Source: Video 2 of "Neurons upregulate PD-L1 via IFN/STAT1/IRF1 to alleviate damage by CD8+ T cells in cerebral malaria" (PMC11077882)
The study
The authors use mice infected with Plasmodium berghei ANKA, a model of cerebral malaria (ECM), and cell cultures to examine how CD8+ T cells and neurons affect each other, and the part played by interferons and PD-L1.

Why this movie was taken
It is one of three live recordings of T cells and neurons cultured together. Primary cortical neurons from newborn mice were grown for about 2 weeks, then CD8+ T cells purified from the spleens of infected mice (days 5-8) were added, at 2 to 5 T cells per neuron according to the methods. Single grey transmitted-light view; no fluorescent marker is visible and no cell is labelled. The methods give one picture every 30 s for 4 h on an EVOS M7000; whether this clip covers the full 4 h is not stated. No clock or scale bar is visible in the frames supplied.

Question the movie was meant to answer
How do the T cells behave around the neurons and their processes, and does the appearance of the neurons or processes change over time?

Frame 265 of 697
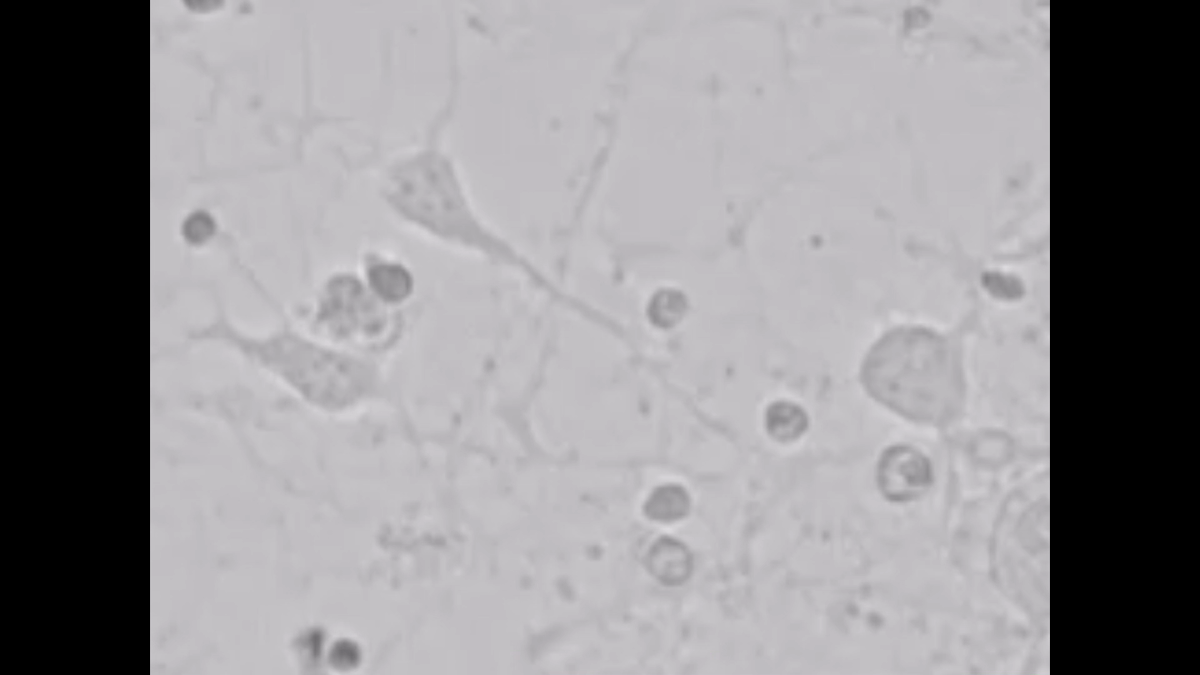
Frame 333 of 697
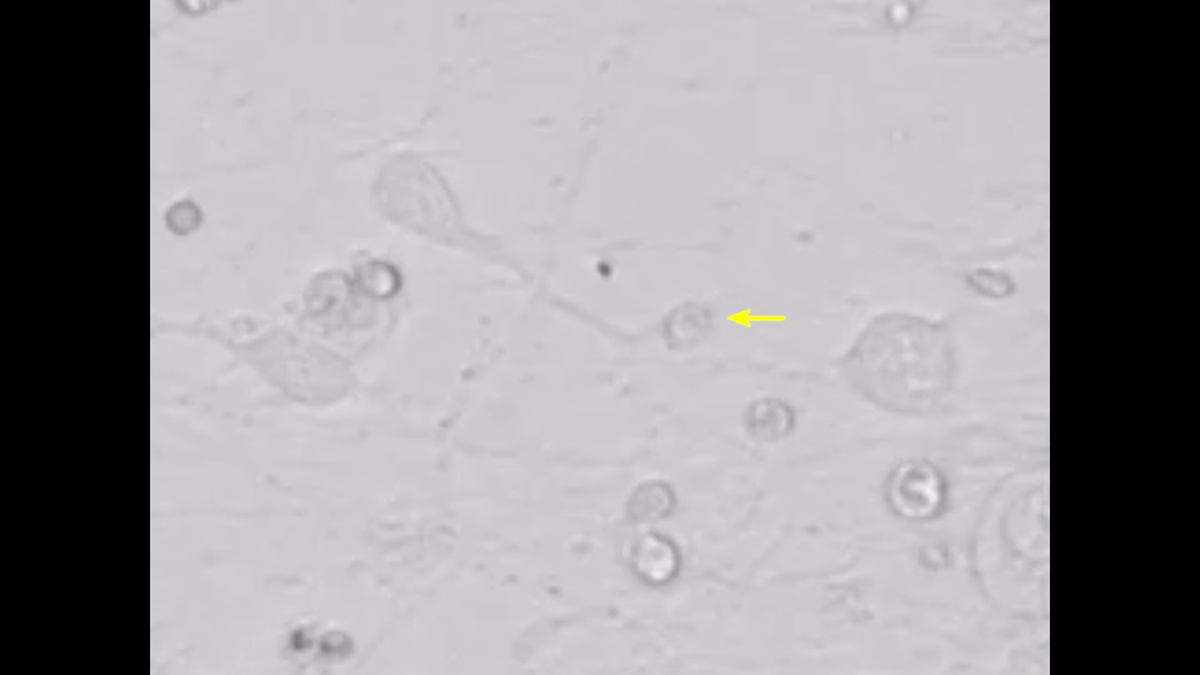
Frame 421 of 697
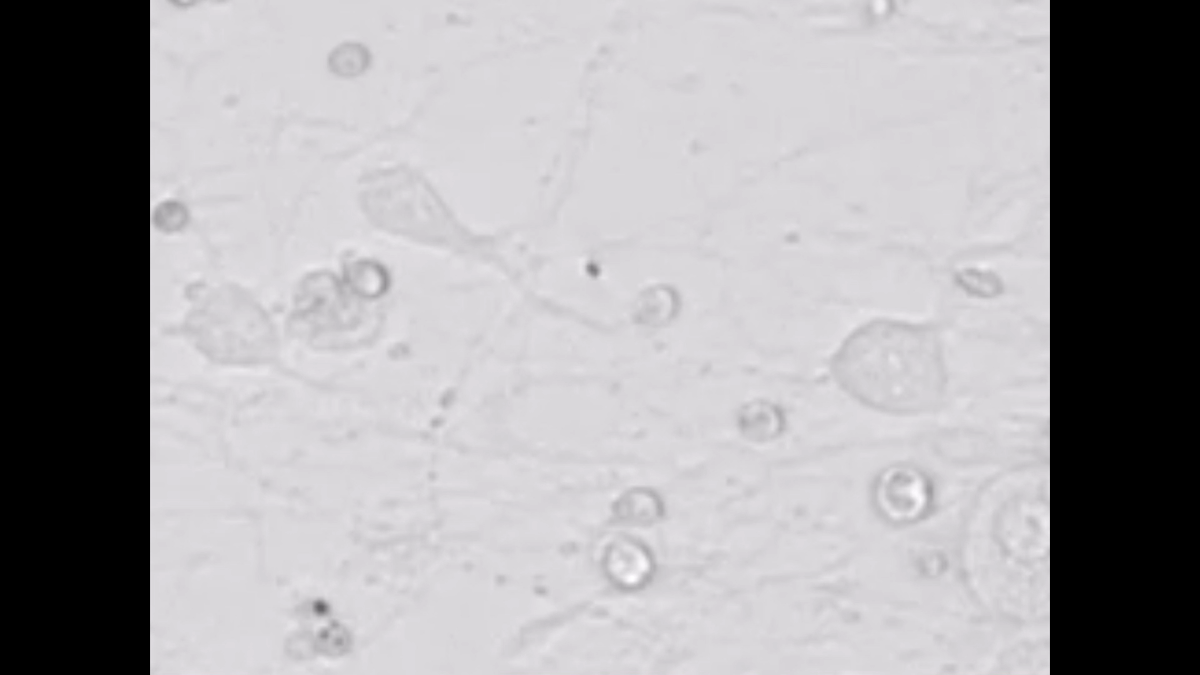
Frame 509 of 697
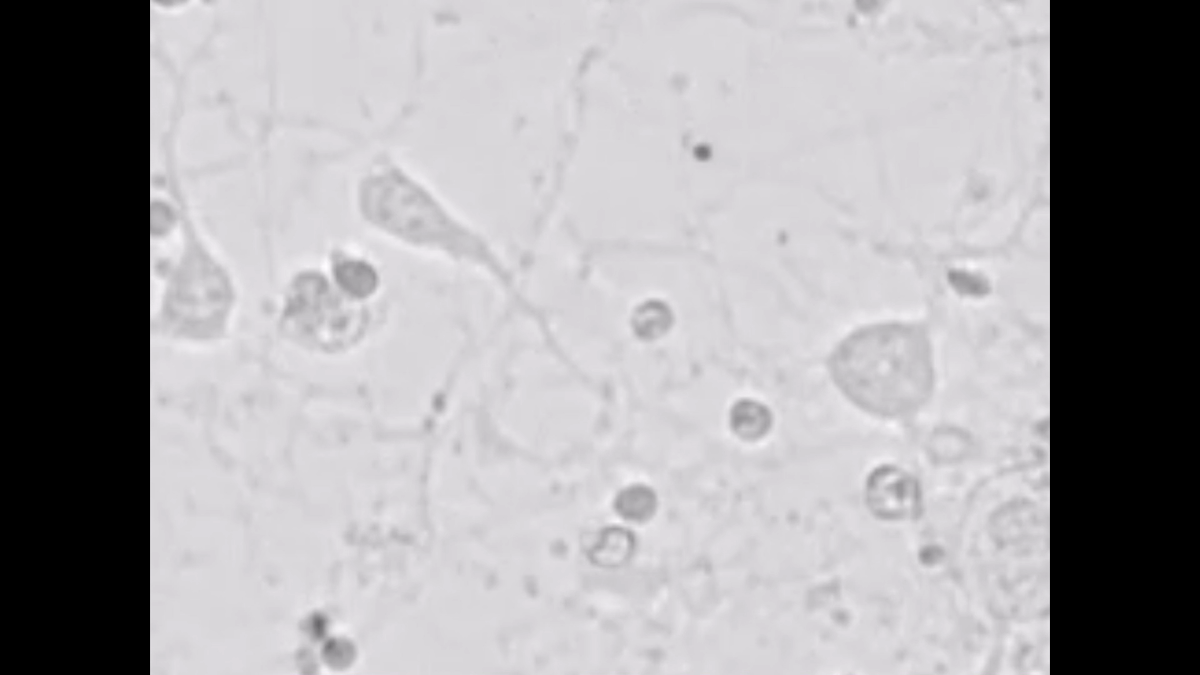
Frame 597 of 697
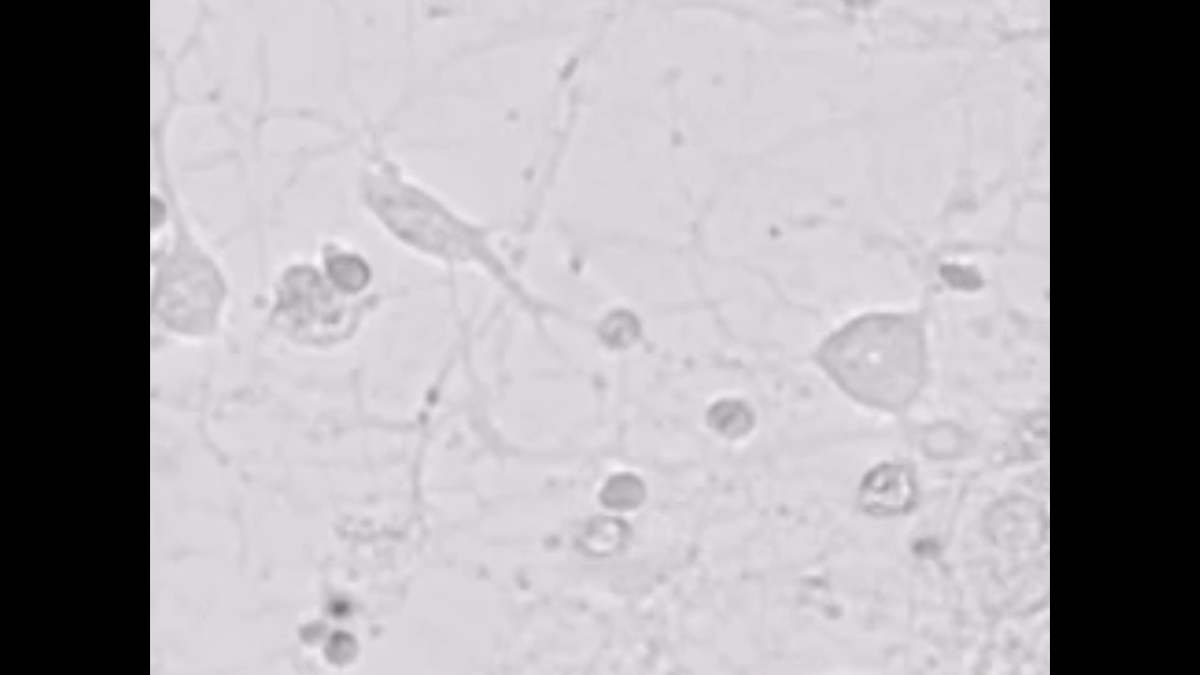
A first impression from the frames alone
Abrupt soma translocation of a mature-culture neuron that leaves a trailing strand. Seen: the soma lies below the cluster at 398 and beside it at 418, then creeps on to about 458-478. A fine strand trails from its rear. The cluster, its attached cell and the anchored T cell keep their relative positions, so stage drift does not explain this. Known: in developing neurons, actomyosin drives saltatory soma movement along a leading process. Inference: a slow creep followed by a jump suggests stored tension released when rear adhesion fails. Such movement is not expected of a settled two-week neuron, so the cell could be misidentified, or adhesion could be weakened by stress or inflammatory factors.

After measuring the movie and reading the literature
A neuron's body slides past its neighbours
In a two-week-old brain-cell culture with added T cells, one neuron-like cell out of seven followed crept, sped up, slid over a cell length along its own branches and stopped, trailing a thin strand, while its neighbours stayed put.

One of seven neuron-like somata followed in three movies travelled far; the cause cannot be tested, because all three movies contain T cells and no cell carries a marker.

The event itself is real. The field drifts slowly left, so position was measured against a fixed dust speck. The lumpy cluster and the cell attached to it hold their places within about 10 pixels, while the lower-left soma travels about 140-150 pixels, or four to five T-cell diameters. The nearby T cell was tracked only to frame 381; later its fixed place is judged by eye. A kymograph shows the course: still until about 200-225, creeping until about 390, fast until about 455, then stationary. In the same analysis the right-hand soma stays put.

The word 'jump' needs correcting. The rear tapers at 395-405, peels from beneath the cluster and leaves a thin strand, while the front glides forward and the body rounds up. Part of the rear's displacement is this shortening. Focus changes near 311 and 455 do not explain the movement, and drift between 397 and 417 is only 1-3 pixels. Elapsed time is unknown, because frames per picture could not be fixed.

The best reading is somal translocation along existing processes. Two lie ahead of the cell, one toward the T cell. The cell stays intact, which argues against plain death. It resembles known migration in young neurons, where adhesion near the soma must be released and leading-process tension can trigger contraction at the rear. Neither was measured here; neuronal identity rests on shape.

A 'settled' neuron may be less settled than assumed. The paper's neurons were grown about two weeks on poly-L-lysine, and neurons on adsorbed poly-D-lysine are reported to regroup from about day 7. That makes ordinary culture behaviour a credible explanation, though it is not tested either. T-cell injury remains possible: the paper reports LDH release and MAP2 loss in these co-cultures.

Neither other movie shows a comparable move: one soma in Video 1 and three in Video 3 shift about 6-16 pixels against neighbouring cells or neurites, though one Video 3 reference gives about 25. The upper neuron in this field moves about 20-25 pixels and changes shape.

The passages read describe this video as T cells adhering to and damaging axons; Figures 2 and 6a hold end-point data only. The supplementary figures were not available. What is left as new is one well-resolved example in an unusual setting. Neuron-only recordings with a neuronal marker would decide whether inflammation matters.

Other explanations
1) Drift, refocus or a cut: excluded as the main cause. <0.02. 
2) Early injury with retraction and rounding caused by T cells: the cell does shorten and T cells are near it, and the paper reports MAP2 loss and LDH release after co-culture, which favours this; but no blebbing or collapse by frame 697, unlike the deteriorating soma of Video 1. As the main explanation about 0.13; as a trigger of detachment about 0.2, untestable. 
3) The T cell at the leading process pulls or anchors it: the soma ends beside that T cell; against, the T cell does not move, the process was there at frame 1 and seems to continue past it. About 0.1. 
4) A motile glial or immature cell: no marker, and no glial inhibitor named in the culture Methods. About 0.2; overlaps with the main reading. 
5) The cluster pushes the soma: it does not change place. About 0.05. 
These overlap and do not sum to 1.

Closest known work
Nearest: PMC10320290 (opened, passages): cortical neurons on adsorbed poly-D-lysine regroup into clusters from about day 7; a cited 1986 study suggests changing adhesion and rising cell mobility. Same: neurons relocating late on polylysine. Differs: still images, clustering, no T cells. What is left as new: a time-resolved single soma gliding away from a cluster in a T-cell co-culture. 
PMC3062553 (opened, passages): migrating SVZa neurons need adhesion release near the soma; failure leaves a trailing process. Differs: newborn neurons. 
PMC11790904 (opened, passages): leading-process tension triggers calcium, rear myosin and somal translocation. Differs: olfactory interneurons in Matrigel. 
PMC8100528 (opened, passages): time-lapse of human CD8+ T cells on astrocytes and neurons; T-cell motion measured; no neuron-body displacement in the passages read. 
PMC2131750 (abstract opening only): motor neuron somal migration after boundary cap cell ablation.

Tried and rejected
Drift, refocus and splicing as causes. A one-frame jump: rejected, the move is gradual. Number of file frames per acquired picture: inconclusive, only an 8-frame rhythm was found (a check failed before giving numbers). Template tracking of dim mid-field T cells: scores near 0, not used. General movement of all somata: rejected.

